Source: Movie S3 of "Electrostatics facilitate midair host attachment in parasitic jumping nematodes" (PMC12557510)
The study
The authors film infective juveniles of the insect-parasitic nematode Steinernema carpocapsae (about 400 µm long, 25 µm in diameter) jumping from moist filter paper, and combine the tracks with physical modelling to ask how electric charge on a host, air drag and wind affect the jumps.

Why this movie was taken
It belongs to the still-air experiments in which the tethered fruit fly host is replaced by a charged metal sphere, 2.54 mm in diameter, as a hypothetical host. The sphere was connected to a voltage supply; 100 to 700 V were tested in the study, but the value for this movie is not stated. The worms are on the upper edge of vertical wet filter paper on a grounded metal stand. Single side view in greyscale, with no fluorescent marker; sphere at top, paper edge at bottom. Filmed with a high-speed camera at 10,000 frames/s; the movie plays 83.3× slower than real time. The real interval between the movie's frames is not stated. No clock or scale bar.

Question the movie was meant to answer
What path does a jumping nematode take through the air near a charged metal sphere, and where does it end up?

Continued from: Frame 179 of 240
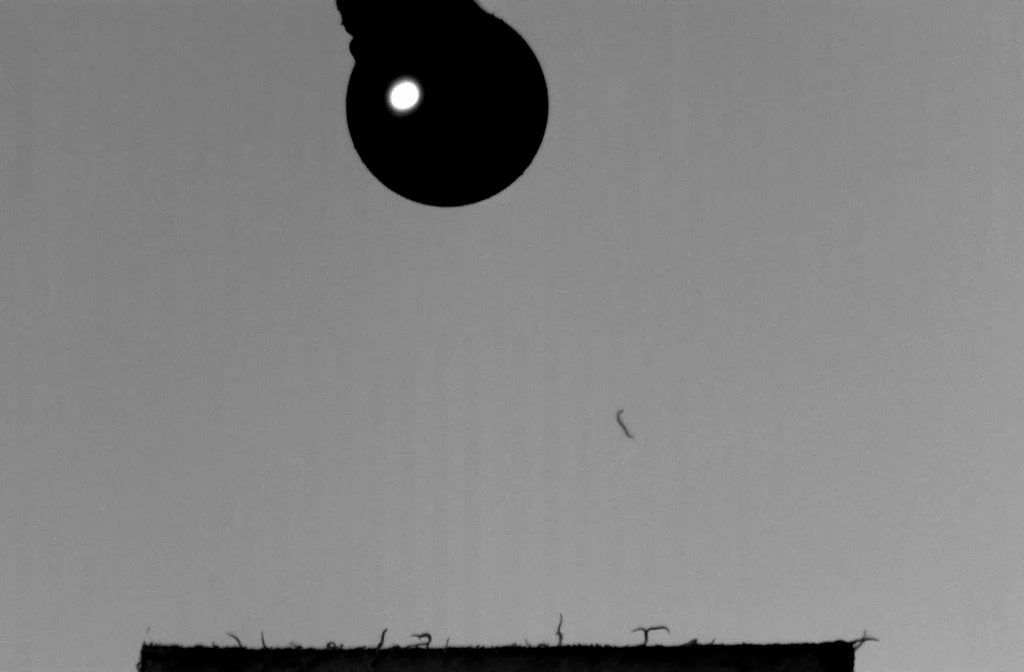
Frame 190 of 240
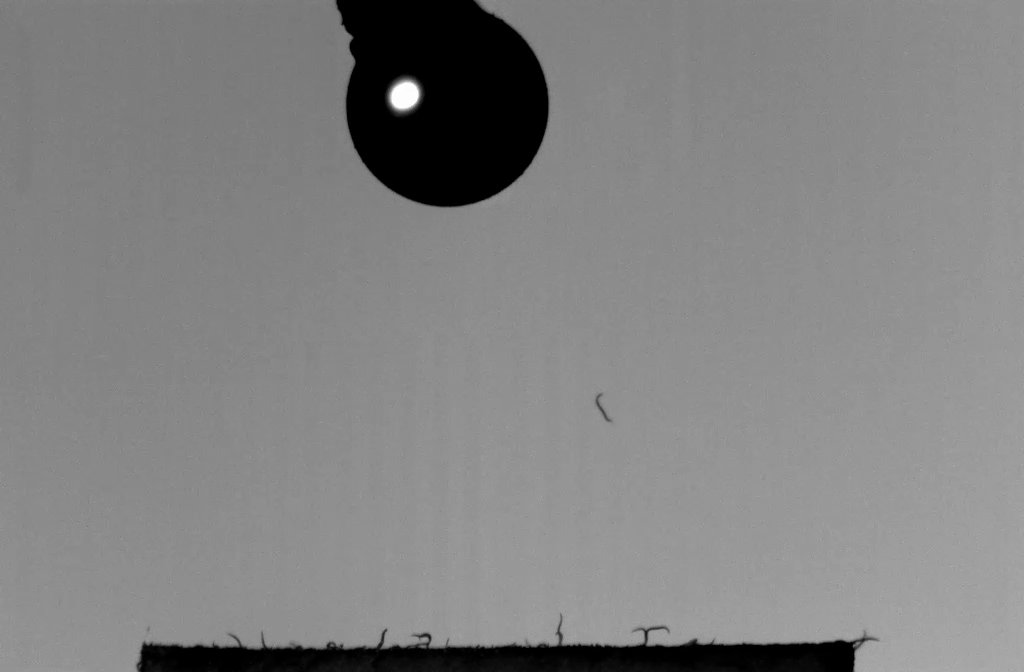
The worm's net charge is probably what keeps pulling it in: insulating air gives charge acquired at the paper little chance to leak away. It rises about 0.22 mm and moves 0.28 mm inward, and its path steepens to about 38°, so the climb again grows faster than the inward drift. It is now about 3 mm from both sphere and paper.

With the same assumptions as before, the upward pull is now about 1.7 times the worm's weight. The total pull has probably grown roughly 1.5- to 1.7-fold since frame 124. That gentle rise fits attraction of a charged body, which should grow about 1.7-fold over this distance if inverse-square; an uncharged worm, merely polarised by the field, should feel a nearly fourfold rise.

The body stays near 70° with the same hook, again compatible with field alignment and passive flight. A jump aimed away from this model host is being redirected toward it, though contact is not yet certain.

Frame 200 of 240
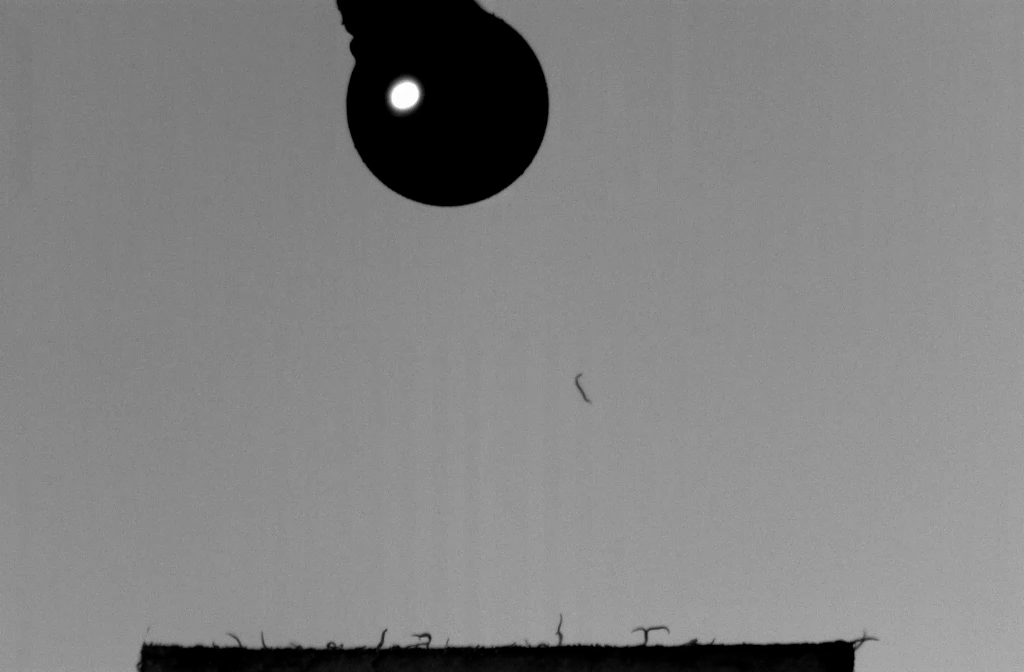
The worm is now crossing from the paper's half of the gap into the sphere's, carried by a pull that keeps outgrowing its weight. Over 10 frames it rises about 0.25 mm and moves 0.27 mm inward, both slightly faster per frame than before, leaving it roughly 2.65 mm from the sphere and 3.2 mm above the paper. Its path has steepened to about 42°, with the sphere at about 64°.

The simple force balance now gives an upward pull of about 1.8 times the weight. Inward speed suggests a bit more: it has risen about 40% since frame 124, where that balance predicts about 20%, so the total pull has probably grown about 1.6- to 1.9-fold. That suits a fixed net charge, since an inverse-square pull would grow about twofold, against nearly sixfold for polarisation alone.

The body holds near 70° with its hook unchanged, so it still appears to be a passive passenger.

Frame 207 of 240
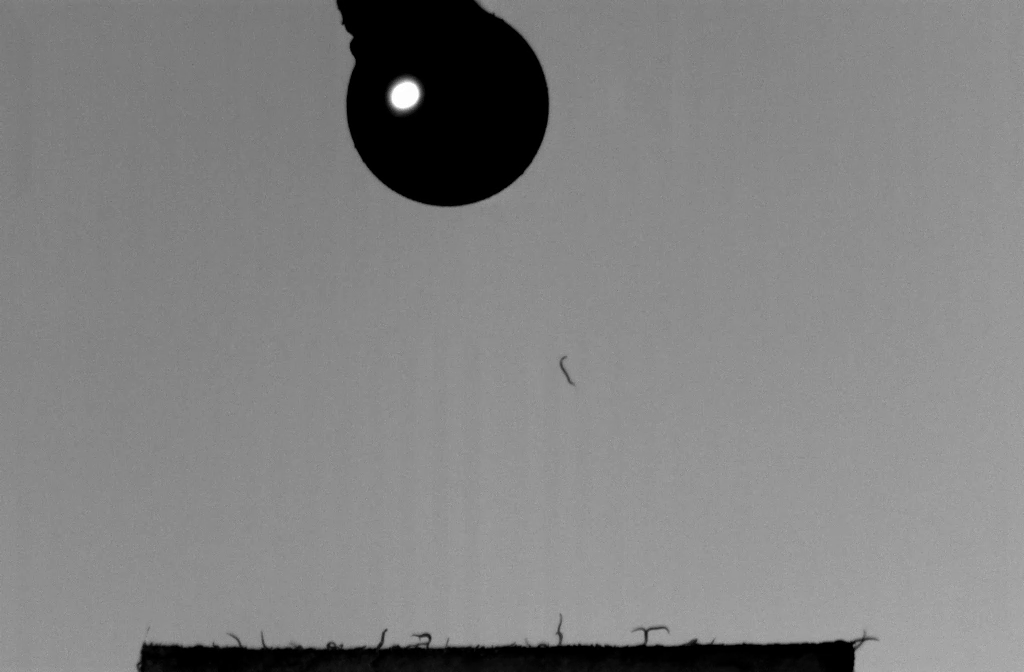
The worm is now climbing slightly faster than it drifts inward, for the first time since it turned back, because the growing pull leaves a larger surplus over its weight. In seven frames it rises about 0.22 mm and moves 0.2 mm inward, faster per frame than before, mostly in the climb. It is roughly 2.4 mm from the sphere's surface.

Its path steepens to about 46°, with the sphere at about 66°. The simple balance puts the upward pull near twice the worm's weight, so it would now rise about as fast as it would fall with no pull. That is probably a slight overestimate, because a slender, steeply held body slips more easily along its length.

The body stays at 65–70° and now points nearly at the sphere. This still favours field alignment, although the sphere's direction has steepened toward the body's tilt rather than the reverse. The unchanged hook shows no steering.

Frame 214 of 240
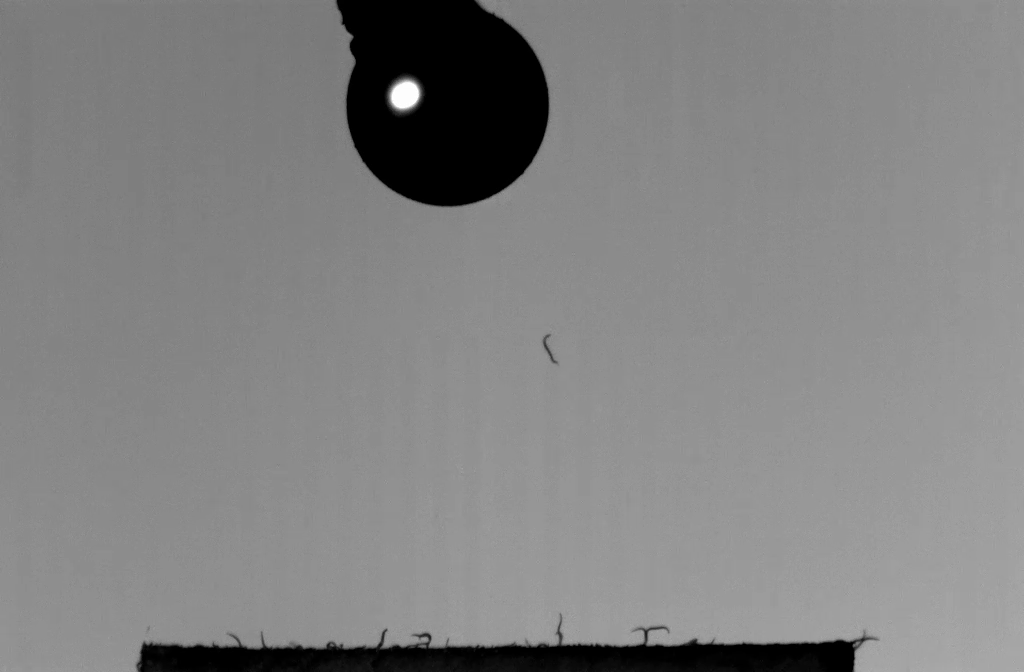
The worm's climb keeps outpacing its inward drift as the pull grows further beyond its weight. In seven frames it rises about 0.27 mm and moves 0.22 mm inward, leaving it about 2.1 mm from the sphere's surface. Its path steepens to about 51°, with the sphere at about 67°, and the simple balance gives an upward pull just over twice its weight.

If the movie plays at 30 frames/s, which is my assumption, frames are 0.4 ms apart, exactly four camera frames, and the climb is about 0.1 m/s. A 400 µm worm should settle in air at a similar order of speed; in the study's film of a grounded fly, a worm falls at about 0.06 m/s if scaled by body length. So a pull of a few nanonewtons would suffice. That size also implies momentum lasting several milliseconds, so while the worm accelerates its speed lags behind the force and the balance probably underestimates the pull.

The body holds its hook at roughly 70–74°, still compatible with field alignment and passive flight.

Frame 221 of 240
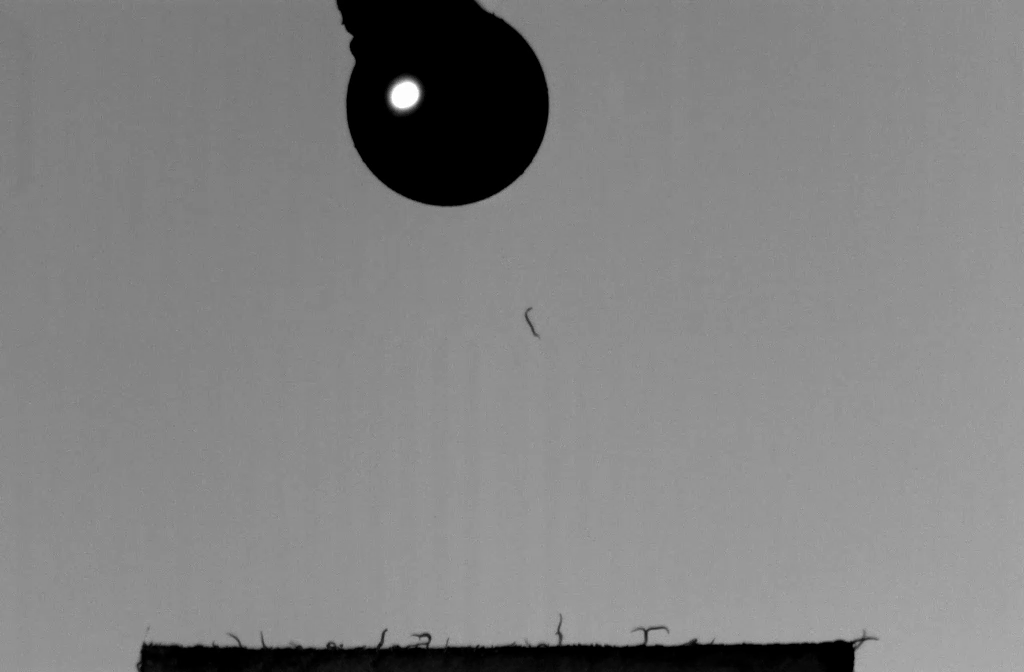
The worm is now on a collision line with the sphere as seen from the side: if extended straight, its present path would strike the lower part of the sphere well inside its edge. In seven frames it climbs about 0.33 mm and moves 0.23 mm inward, leaving it roughly 1.7 mm from the surface, about four body lengths. Depth is not measured directly from one view, but the worm is now about as sharply imaged as it was soon after launch, so it is probably close to the focal plane again. Contact has not yet happened.

The climb quickens by about a quarter while inward drift barely changes. A pull toward the sphere explains this, because the sphere's direction has steepened to about 69°, so less of the growing force acts sideways. The path itself has steepened to about 55°.

The body keeps its hook and tilt near 70–75°, so I still see no steering. For an ambusher that cannot correct its aim, such attraction would enlarge the target: a poorly directed jump could still reach a charged host.

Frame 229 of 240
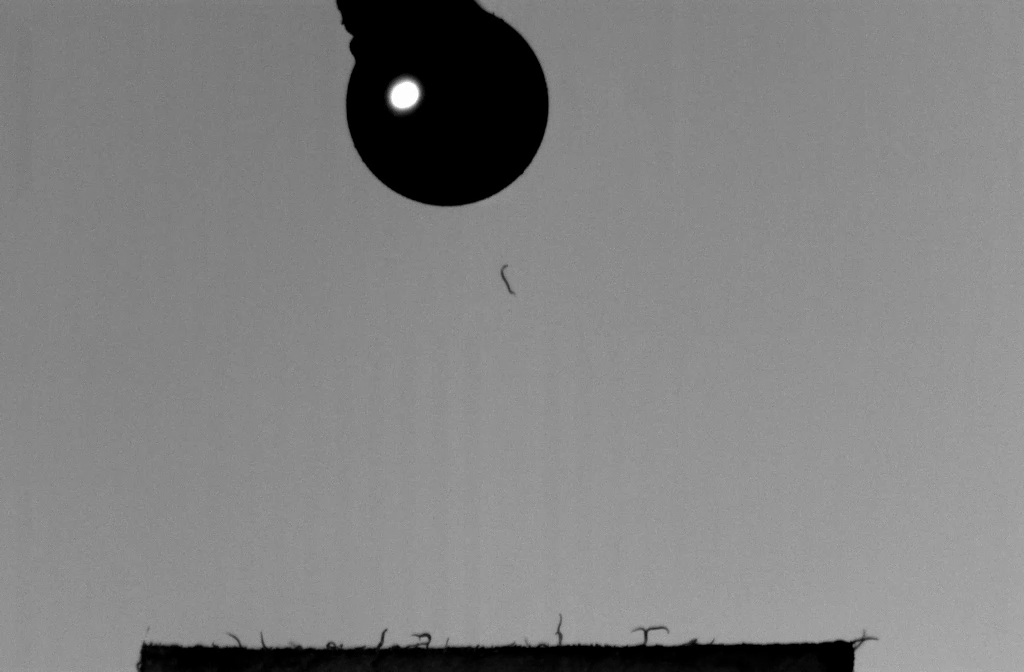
The worm is now in the steep final part of its approach, where the pull clearly outruns drag and it keeps gaining speed. In eight frames it climbs about 0.54 mm and moves 0.3 mm inward, leaving its middle roughly 1.05 mm from the sphere's surface, under three body lengths. The climb is about 40% faster per frame than before. Its path steepens to about 61°, with the sphere at about 71°.

The simple balance gives an upward pull of about 2.7 times the worm's weight, probably an underestimate during acceleration. An attraction acting on net charge should grow about 1.6-fold over this approach if inverse-square. Polarisation of the body may now add to it, because the field is most uneven near the sphere; I cannot separate the two here.

The projected collision point has moved toward the sphere's centre, so a landing looks more likely, depth permitting. The body keeps its hook and a tilt near 75°, showing no steering or visible preparation for contact.

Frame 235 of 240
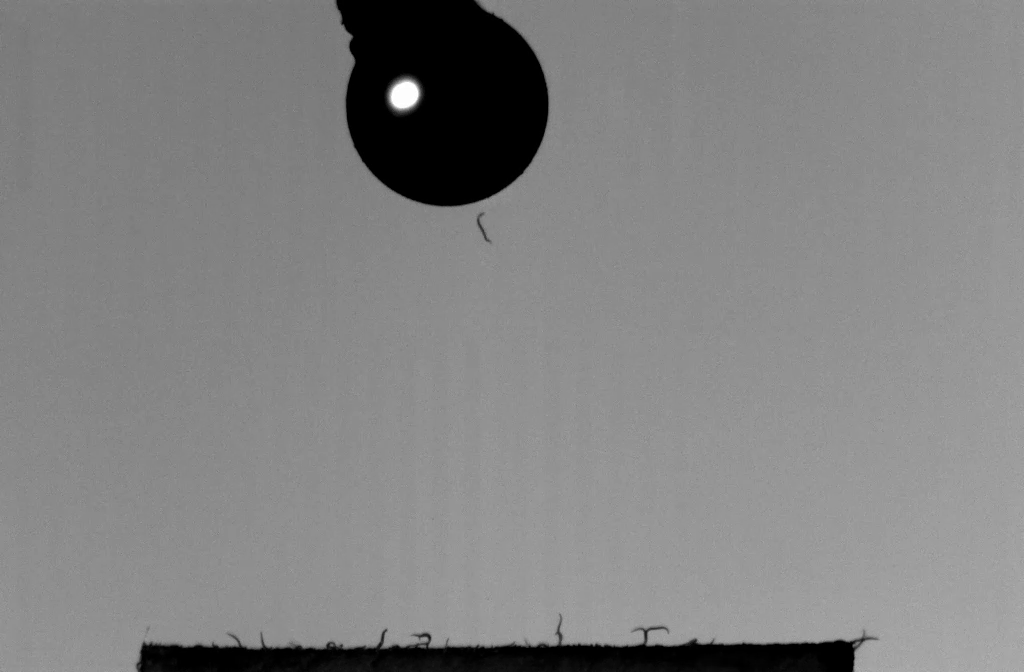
The worm is being pulled through its last fraction of a body length and is accelerating sharply, so it now outpaces what drag can restrain. In six frames it climbs about 0.65 mm and moves 0.28 mm inward. The climb averages about 60% faster per frame than before and is quickest in the last two frames. As seen from the side, its middle is roughly 0.36 mm from the surface and its leading end about 0.17 mm, with no contact yet.

An inverse-square pull on net charge would roughly double over this approach. Very near metal, the worm's charge should also draw opposite charge toward the facing surface, and polarisation should add more. These probably contribute, but momentum hides their shares.

The path steepens to about 66°, with the sphere at about 73°. The hook and tilt near 75° persist, so the worm shows no braking or reaching: its arrival still looks passive. On this course it should touch within a frame or two, depth permitting.

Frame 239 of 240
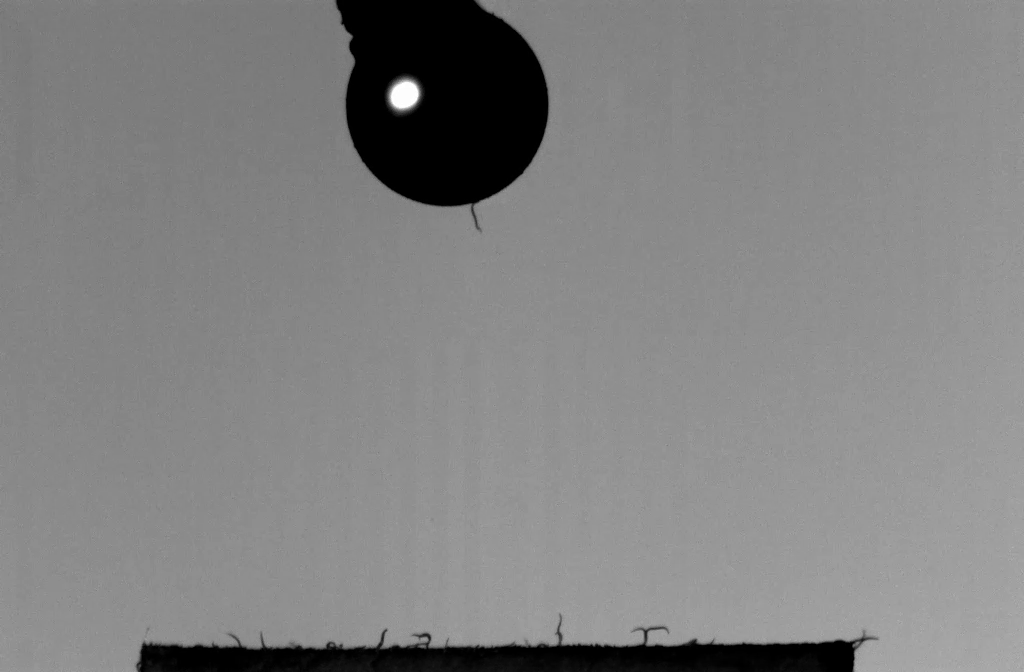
The worm has landed on the model host and is held there. Its leading end meets the sphere's underside by frame 236, about 0.3 mm from the lowest point on the side it approached from. In the next frame its free end swings slightly inward, probably on leftover momentum, and then the animal stays put with no bounce. This abrupt stop settles the depth question: a worm passing in front of or behind the sphere would have kept moving.

Capillary adhesion from the water film of a moist worm is a likely hold, though the film is not resolved. On touching bare metal the worm should in time lose its opposite charge and take on the sphere's polarity, which would push it away. The movie does not show whether that exchange has happened, so electrical attraction could still be helping.

The body projects almost perpendicular to the metal, as the field would favour, with no crawling visible. A jump launched away from this host thus ended on it, most probably through electrical attraction.

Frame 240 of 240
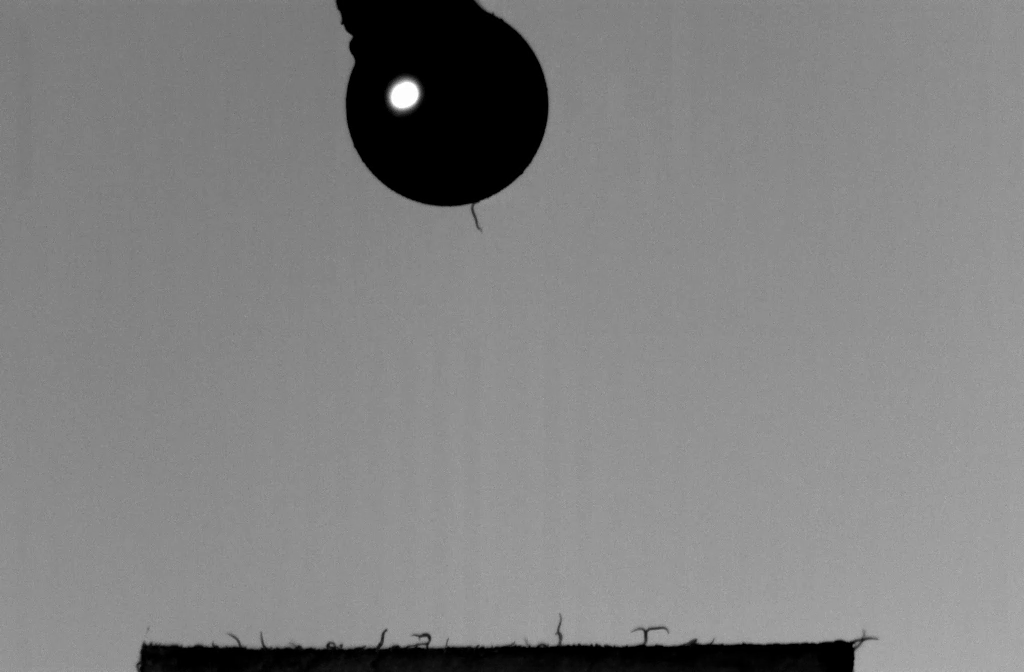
The worm stays attached to the model host, with no visible change in this last frame: its contact point, bend and projecting free end are the same. At my assumed 0.4 ms per frame, the hold has been seen for only about 1.6 ms, so it shows capture without rebound but not lasting attachment. The interval is also too short to judge whether it will crawl or whether its charge has passed to the metal.

On the paper most projections have kept their places throughout, but one slender upright one has slowly swung its tip about 0.06 mm toward the sphere's side over the whole movie. It is probably a live, waving worm that stayed behind, although a limp fibre could be pulled in the same way.

The movie's answer is a path that left away from the sphere, stalled in drag, turned back and climbed passively to a landing, most probably through attraction of its net charge. In the study's film of a grounded fly, by contrast, a worm that stalled below the fly sank back to the paper. Single trials cannot prove the cause, but that contrast supports it.

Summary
An infective juvenile jumps by releasing elastic energy, known from other work to be stored in a bent body held by a water film; it then flies passively. Times assume 30 frames/s playback, or 0.4 ms per frame. The worm leaves the paper between frames 8 and 9 (about 3 ms), heading away from the sphere, probably from a small lump that vanishes in the same frame. Drag nearly stops it by frame 54 (21 ms), about 4 mm sideways. Around frames 59–63 (24–25 ms) it turns back, sinks slightly, levels off around frames 100–120 (40–48 ms), then climbs. Near frame 142 (57 ms) it passes its jump's peak height, and it touches the sphere by frame 236 (94 ms), staying attached to frame 240. Gravity and drag alone cannot produce this return and climb. The probable cause is charge drawn from ground through the wet paper and trapped at take-off, giving an attraction that grows with approach.

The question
The worm follows an open loop: shallow launch away from the sphere, stall, reversal, nearly level return, then a steepening, accelerating climb. It ends on the sphere's underside, almost directly above its probable launch point. Frames 9–63 show the outward flight and reversal, 82–124 the return, 140–235 the climb and 236–240 the landing. The path in the viewing plane and its endpoint are answered clearly. Depth is not measured, but the worm blurs on the way out and sharpens on the way back, and its abrupt stop supports true contact. The cause is answered less directly. In the study's film of a grounded fly, a stalled worm falls at about 0.026 mm per frame (scaled by body length), whereas this one never sinks faster than about 0.003. An inverse-square pull with drag and gravity follows the track from frame 46 to 233 within about 0.02 mm, whereas a pull on polarisation alone misses by about 0.3 mm. So attraction of a net charge fits best, but this is one worm at an unstated voltage, in a model that ignores depth, without the same sphere uncharged.

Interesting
1. The body resumes rotating after its tumble fades, then holds about 60–75° from frame 155. The study's worm near a charged fly likewise turns and then holds its angle, while the one near a grounded fly keeps drifting in tilt as it falls. The field may align the worm and decide which end lands first. Moderately confident; airflow could also turn a hooked body. Track head and tail in dead worms, with voltage on and off.

2. The worm stops without bouncing (frames 236–240), although charge exchange with metal should cause repulsion. Its water film may capture it, or it may still hold opposite charge. Unsure, with under 2 ms seen. Film longer, switch voltage off after landing, and vary worm wetness and sphere coating.

3. Most projections on the paper stay put while the airborne worm is lifted, but one upright one slowly swings its tip about 0.06 mm toward the sphere's side. If some are worms, water adhesion here outweighs the pull and the jump supplies the release. Jumping is not always needed: in the study's other films a rubbed syringe and a charged droplet pull standing worms off the paper. Low confidence, since some projections may be fibres. Identify them at higher magnification, then raise the voltage and find where non-jumping worms detach.

